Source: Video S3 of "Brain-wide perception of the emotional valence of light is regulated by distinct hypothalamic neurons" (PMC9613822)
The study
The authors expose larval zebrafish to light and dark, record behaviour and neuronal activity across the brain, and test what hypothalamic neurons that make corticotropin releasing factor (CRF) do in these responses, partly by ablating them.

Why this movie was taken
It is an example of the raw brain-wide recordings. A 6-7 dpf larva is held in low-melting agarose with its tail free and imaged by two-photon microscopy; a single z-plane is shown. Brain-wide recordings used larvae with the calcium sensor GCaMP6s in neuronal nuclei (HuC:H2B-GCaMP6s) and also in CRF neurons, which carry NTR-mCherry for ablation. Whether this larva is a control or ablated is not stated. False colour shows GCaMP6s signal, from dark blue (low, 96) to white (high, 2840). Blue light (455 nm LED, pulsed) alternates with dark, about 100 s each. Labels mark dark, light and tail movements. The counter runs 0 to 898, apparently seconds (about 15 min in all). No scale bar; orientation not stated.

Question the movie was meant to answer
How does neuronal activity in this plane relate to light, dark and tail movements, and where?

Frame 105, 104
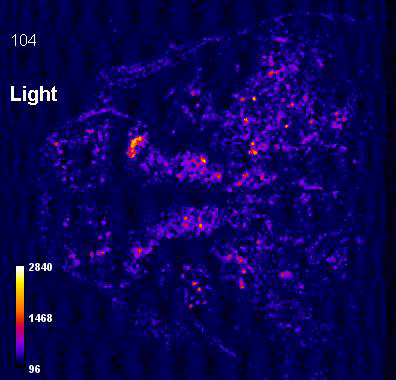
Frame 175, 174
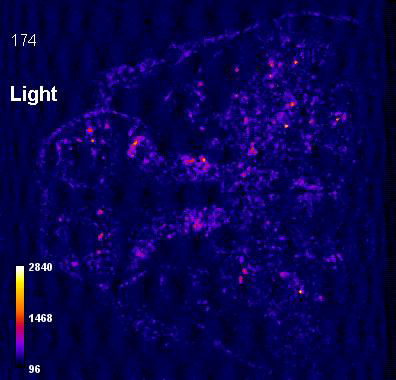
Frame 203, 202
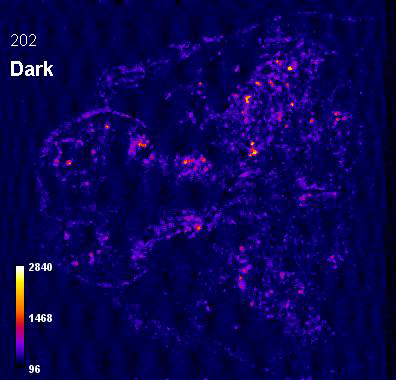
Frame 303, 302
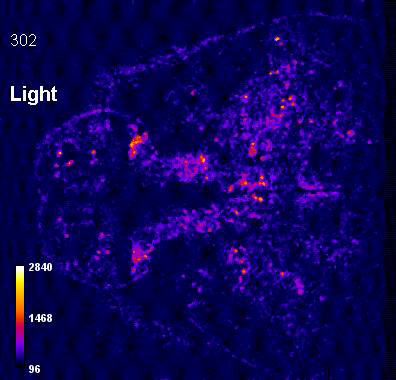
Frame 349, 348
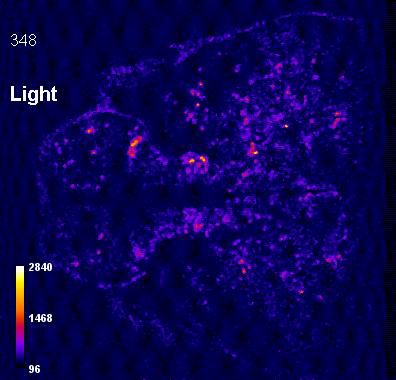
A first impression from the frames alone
The midline group's light-onset response grows and lasts longer after the first light period. Seen: at the first onset the midline cells rise only slightly (104) and are inconspicuous at 128. At 302, 512 and 704 they are clearly bright on both sides. They are weak again by 332-348, but after the third and fourth onsets cells there are still bright at 538 and at 718-744. Tail movement at 304 confounds the second onset, but no movement is marked at 500-560 or 700-788. The denser-side front cluster responds to every onset, so light input is not simply growing everywhere. Inference: this group may sensitise to repeated light or follow a slowly changing arousal state. Its place behind the forebrain, near the midline, makes hypothalamus, preoptic area, thalamus or posterior tuberculum possible, so it is relevant to a study of hypothalamic CRF neurons. Slow focal drift could imitate this growth.

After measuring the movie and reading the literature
First light barely wakes midline brain cells
In one zebrafish larva, a small two-sided group of cells near the brain's midline responds weakly to the first light and several times more strongly to the next three; one fish cannot show whether light experience, settling down or recent movement is the reason.

The cause cannot be tested here: that needs more fish, a first light given after long quiet, and neighbouring planes. What can be checked is the pattern, and it is real in this one larva.

Nuclei on both sides of the midline, behind the forebrain bands, respond weakly to the first light and strongly to the next three. In 22 of 28 peaks all three later responses exceed the first; so do 14 of 22 peaks chosen from dark frames alone and 77 of 120 points on an unselected grid. For the 28 peaks the rises are 53, 247, 295 and 308, from a similar dark level.

Two parts of the reader's title need narrowing. 'Grows': only 5 of 28 peaks rise stepwise over onsets 2 to 4, and two seconds after light-on, before any movement, the rises are 46, 230, 212 and 197. It is a step followed by a plateau. 'Lasts longer': between 16 and 60 s all five closely followed cells are more active at onsets 3 and 4, but the first two light periods contain tail movements at 12 and 4 s (the first missed by the reader). Whether movement shortened them is not shown. Activity is lower after three movements in 5 of 5 cells, but not consistently after three others, and near 564 and 790 the fall begins before the label.

Focus is the main technical worry. The first-response pattern matches the third at 0.51, with the best match one pixel away, so much the same cells are probably in view. Against this, posterior streaks dim in that period, few growing cells stand out as peaks then, and two bright movement cells are dim at 112, although equally dim at 564, just after a full onset response. A lateral patch responds about equally every time. I leave focal shift at about 15%.

The best reading is gain set by state or history. The first light arrives while start-of-recording activity is subsiding, 52 s after a movement; later lights follow 126-190 s of quiet. Sensitisation to light remains possible. A simple pause after movement is contradicted at 46-48.

The effect is not exclusive to the midline: 8 of the 40 most-growing spots lie there. The source plots it: Fig. 5, whose tail events match this movie, shows 516 dark-to-light cells climbing over the four onsets, partly through sorting, beside 1523 cells favouring the first light. Growing light-flash responses and a potentiating dark-flash class are in print. The CRF or hypothalamic link is untested. A modest new case of a known kind.

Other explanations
1. Sensitisation by light itself, about 20%. For: step after one exposure, held for three onsets. Against: no further growth. Order, time and movement recency are fully confounded; untested.
2. Focal shift, about 15%. For: posterior streaks dim over 60-200 s; the first-response pattern match is only 0.51; of 6 growing cells, 1 is a clear local peak at 102-110 and 2 at 50-72, against 5 at 502-510; two bright movement cells vary widely (2248, 680, 1322, 722, 1544, 2171 and 1655, 496, 1327, 658, 1693, 1502) and are low at 112, in the first light; midline dark-baseline correlation falls to 0.62-0.74 before onset 4, probably from bouts. Against: those two cells are equally low at 564, just after a full onset response; a third movement cell is steady (782, 814, 1032, 1016, 882; 479 at 846); forebrain outline correlation is at least 0.95; cells absent as clear peaks may simply be inactive; the lateral patch near x180-210 responds equally at all onsets (350, 342, 368, 274).
3. Chance bouts on onsets, about 4%: cells do burst in dark, but all three later onsets are locked.
4. Display scaling, splicing or saturation, about 1%: fixed scale, no duplicates, negligible saturation.

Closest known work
Nearest: PMC9613822 (source; opened), Fig. 5F: growth over onsets in 516 cells of apparently this fish. Left as new: only that an unsorted midline group shows it, as a step and plateau, with synchronous bouts.
PMC4548223 (opened): Fig. 3A legend says light-flash response in larval tectal neuropil increased over time. Differs: neuropil, 1-s red flashes, 13-min trials.
PMC10727501 (opened): a potentiating class (cluster 12) among mainly depressing ones during dark flashes. Differs: dark flashes, long training.
PMC10030118 (opened): recent tectal activity suppresses evoked activity for tens of seconds, with intermittent bursts. Differs: tectum, prey-like spots.
PMC8850451 (opened): loom responses habituate brain-wide; opposite direction.
PMC10667368 (search abstract only): movement-locked inhibition of tectal neurons.

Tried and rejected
- Steady growth: 5 of 28 peaks rise stepwise 2<3<4.
- Midline-only effect: 8 of the 40 most-growing ROIs lie in the box; 91% of responsive midline ROIs (of 22) and 65% of the other 128 have onset 1 below both 3 and 4.
- Selection on the onset-1 response: midline ROIs still grow (253 to 433 and 535) but only 2 qualify; brain-wide the 25 so chosen do not (379, 335, 378, 420).
- Withdrawn from my first draft: quieting after 790 (window was in the dark); movement as the shown cause of the shorter early responses; three cells clearly visible by 50-72 s (retest: one of those three is a clear peak at its own position).
- Hypothalamic or CRF identity: unassigned; depth unknown, and H2B-GCaMP6s is undetectable in most intermediate-hypothalamus CRF neurons.

